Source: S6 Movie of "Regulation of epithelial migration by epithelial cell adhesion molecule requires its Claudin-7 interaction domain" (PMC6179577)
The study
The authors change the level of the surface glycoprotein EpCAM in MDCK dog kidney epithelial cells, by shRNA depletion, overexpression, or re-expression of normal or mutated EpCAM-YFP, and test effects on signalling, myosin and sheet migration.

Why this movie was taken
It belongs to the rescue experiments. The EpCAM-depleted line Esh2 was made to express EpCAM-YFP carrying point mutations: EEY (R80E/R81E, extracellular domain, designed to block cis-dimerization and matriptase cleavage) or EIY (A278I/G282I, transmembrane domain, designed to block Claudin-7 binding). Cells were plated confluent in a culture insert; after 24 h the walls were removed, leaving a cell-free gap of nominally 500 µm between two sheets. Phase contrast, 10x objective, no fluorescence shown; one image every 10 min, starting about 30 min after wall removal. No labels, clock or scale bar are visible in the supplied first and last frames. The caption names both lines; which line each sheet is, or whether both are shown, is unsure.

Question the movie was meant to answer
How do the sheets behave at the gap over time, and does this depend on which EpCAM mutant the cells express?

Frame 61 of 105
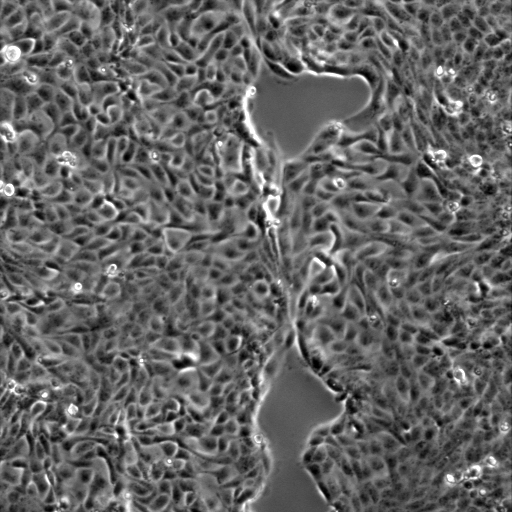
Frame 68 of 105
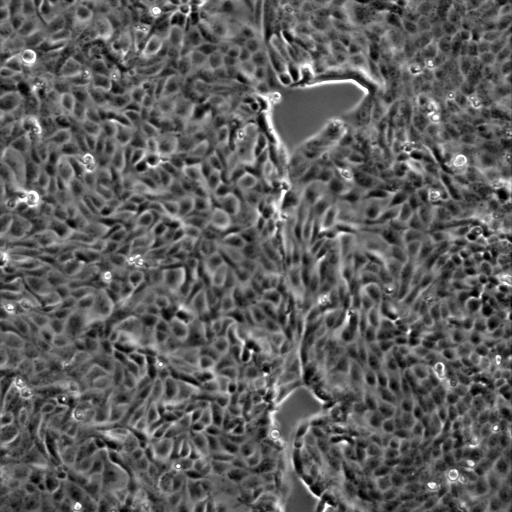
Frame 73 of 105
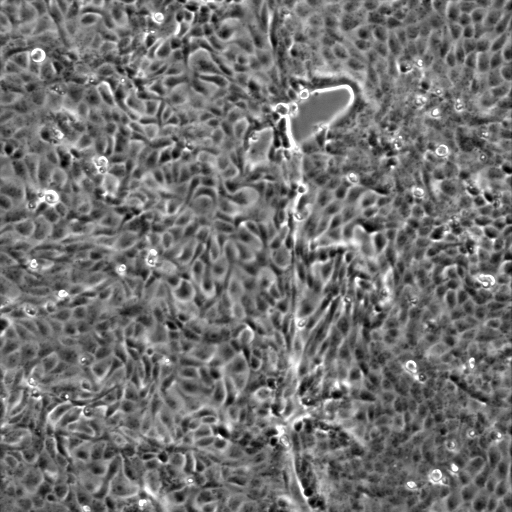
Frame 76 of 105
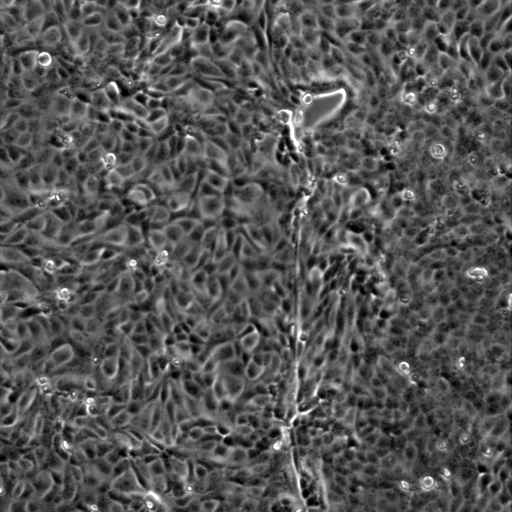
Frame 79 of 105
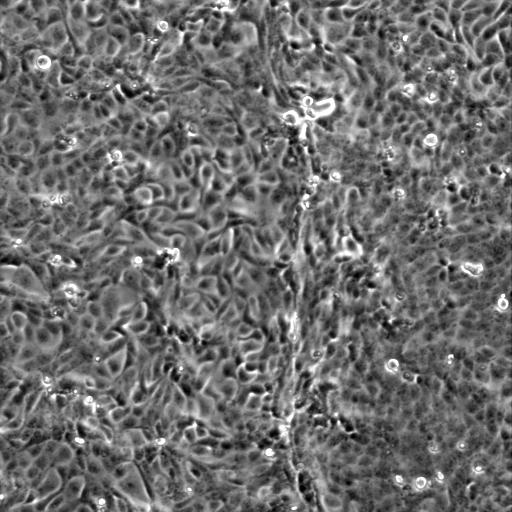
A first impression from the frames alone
Seam reverses direction near final sealing: the sheet that won the race loses the push. Seen: while an opening remains, the upper seam shifts toward the right sheet by roughly 30-45 µm (frames 61-79) and the middle seam is nearly fixed. After about frames 79-85, when the last opening disappears, the upper, middle and lower-middle seam shift toward the left sheet, about 40-70 µm at lower-middle by frame 105. The left sheet had advanced about twice as far before contact. Inference: advance into free space and pressure in a confluent layer may rank the two sheets in opposite order, for example a protrusive, spread sheet against a slower, denser one. The switch may be set by loss of the last free edge. Known from other work: colliding MDCK sheets of unequal density displace each other without a genetic difference.

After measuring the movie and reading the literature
Faster cell sheet is pushed back after contact
In one movie, two kidney-cell sheets closed a gap and the faster sheet first carried the contact line forward, but around the time the last hole closed the line turned and moved back into the faster sheet, by about 25-55 micrometres along most of its length.

What cannot be tested comes first: this is one field, no other movie of the paper seals, and there are no same-line pairs, swapped sides, matched densities or stress measurements. Cause is therefore inferred.

Two sheets of EpCAM-depleted MDCK cells, rescued with different EpCAM mutants, close a gap. Fig 8B shows this same field: left is EIY (designed to block Claudin-7 binding, fast), right is EEY (slow). The left front covers 137 px in 50 frames and the right 67 px.

The reversal is real. Once the sheets touch, the left sheet carries the seam further right, about 48 µm in the upper part and 20-28 µm in the middle. Between frames 74 and 81 the seam turns, bottom first and top last. It then moves left at 8 of 8 tracked heights, by 25-56 µm at seven and under 10 µm at the top. Three tracking windows agree and tracking back closes within 1.7 px. Drift cannot explain it, because flanks and seam move in opposite directions at the same time.

The right sheet does not advance as a block. Flow diverges inside it: near the seam cells go left, while deeper cells go right. Material left of the seam shortens by about a fifth and material right of it stretches by a similar amount. This resembles same-line MDCK collisions in PMC9276766, where a denser sheet expands into a sparser one. Density evidence here is only suggestive. Blob counts shift from 10% fewer on the right at the start to 10% more at contact, but the counter gives the wrong sign in S3 and a second measure is inconsistent. One stained field per line shows larger nuclei in EIY.

Loss of the last free edge is not supported as the switch: three of eight heights turned before the last hole closed. In S5 four of four points, and in S2 two of four, creep towards the faster sheet with a hole open; S2 also has points going the other way. Slow oscillation of the right sheet, seen from frame 20 on, remains a serious rival that one event cannot exclude.

The paper scores coverage at 6 h, before contact; the passages and figures viewed do not treat what follows. The finding is a likely new example of known collision mechanics. That the Claudin-7-binding mutant itself reverses rank between racing and pushing is an untested hypothesis.

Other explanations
1. Spontaneous slow oscillation in the right sheet (about 25%). For: lower right velocity alternates sign near frames 20, 36, 48, 69, 95, up to 4 px/frame; same-line controls in PMC9276766 fluctuate with little net drift; one event cannot separate fluctuation from drift. Against: net leftward shift at 8 of 8 heights over about 25-30 frames, with sustained left compression.
2. Last-free-edge switch (about 10%). For: turning at frames 74-81 is more synchronous than local closure, detected at frames 48-73 (detector misses thin slits). Against: early lower turn; S5 and part of S2.
3. Line-specific repulsion or contact signalling (about 7%). For: different lines meet, a sharp seam persists. Against: no visible gap at the seam; no markers to test it.
4. Cells piling under or over at the seam (about 3%). For: bright piled cells at the lower seam after frame 92. Against: flanking cells move with the seam.
5. Stage drift or focus (<2%): excluded by simultaneous opposite flows.

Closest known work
Nearest: PMC9276766 (opened). Same-line MDCK sheets collide; denser or wider ones displace others for 15-20 h; flow near contact reverses; centre of expansion lies in the denser sheet; blebbistatin reduces the shift. Same: seam shift and divergent flow inside the displacing sheet. Differs: no EpCAM mutants; that work cites advance speed as independent of density, so it does not oppose racing and pushing. What is left as new: one example, with EpCAM mutants, in which the faster sheet is the one displaced.
PMC7757824 (opened): models antagonistic Ras/wild-type collisions in which one sheet pushes the other back; no reversal in the passages read.
PMC11696905 (opened): EpCAM depletion makes MCF7 spheroids spread; no sheet collision in the passages read.
The deformation-wave paper on repulsive boundaries was not found by search and was not read.

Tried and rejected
First cell counter and texture width: rescaling control failed (1.25 vs 1.56), not used. Second counter: also compresses differences; signs right in S1 and S2, wrong in S3, so only suggestive. Whole-frame phase correlation as drift measure: follows cells, not dish. Gap mask for sealing time: misses thin slits. The y440 tracer before frame 76 lies in the gap and was discarded.

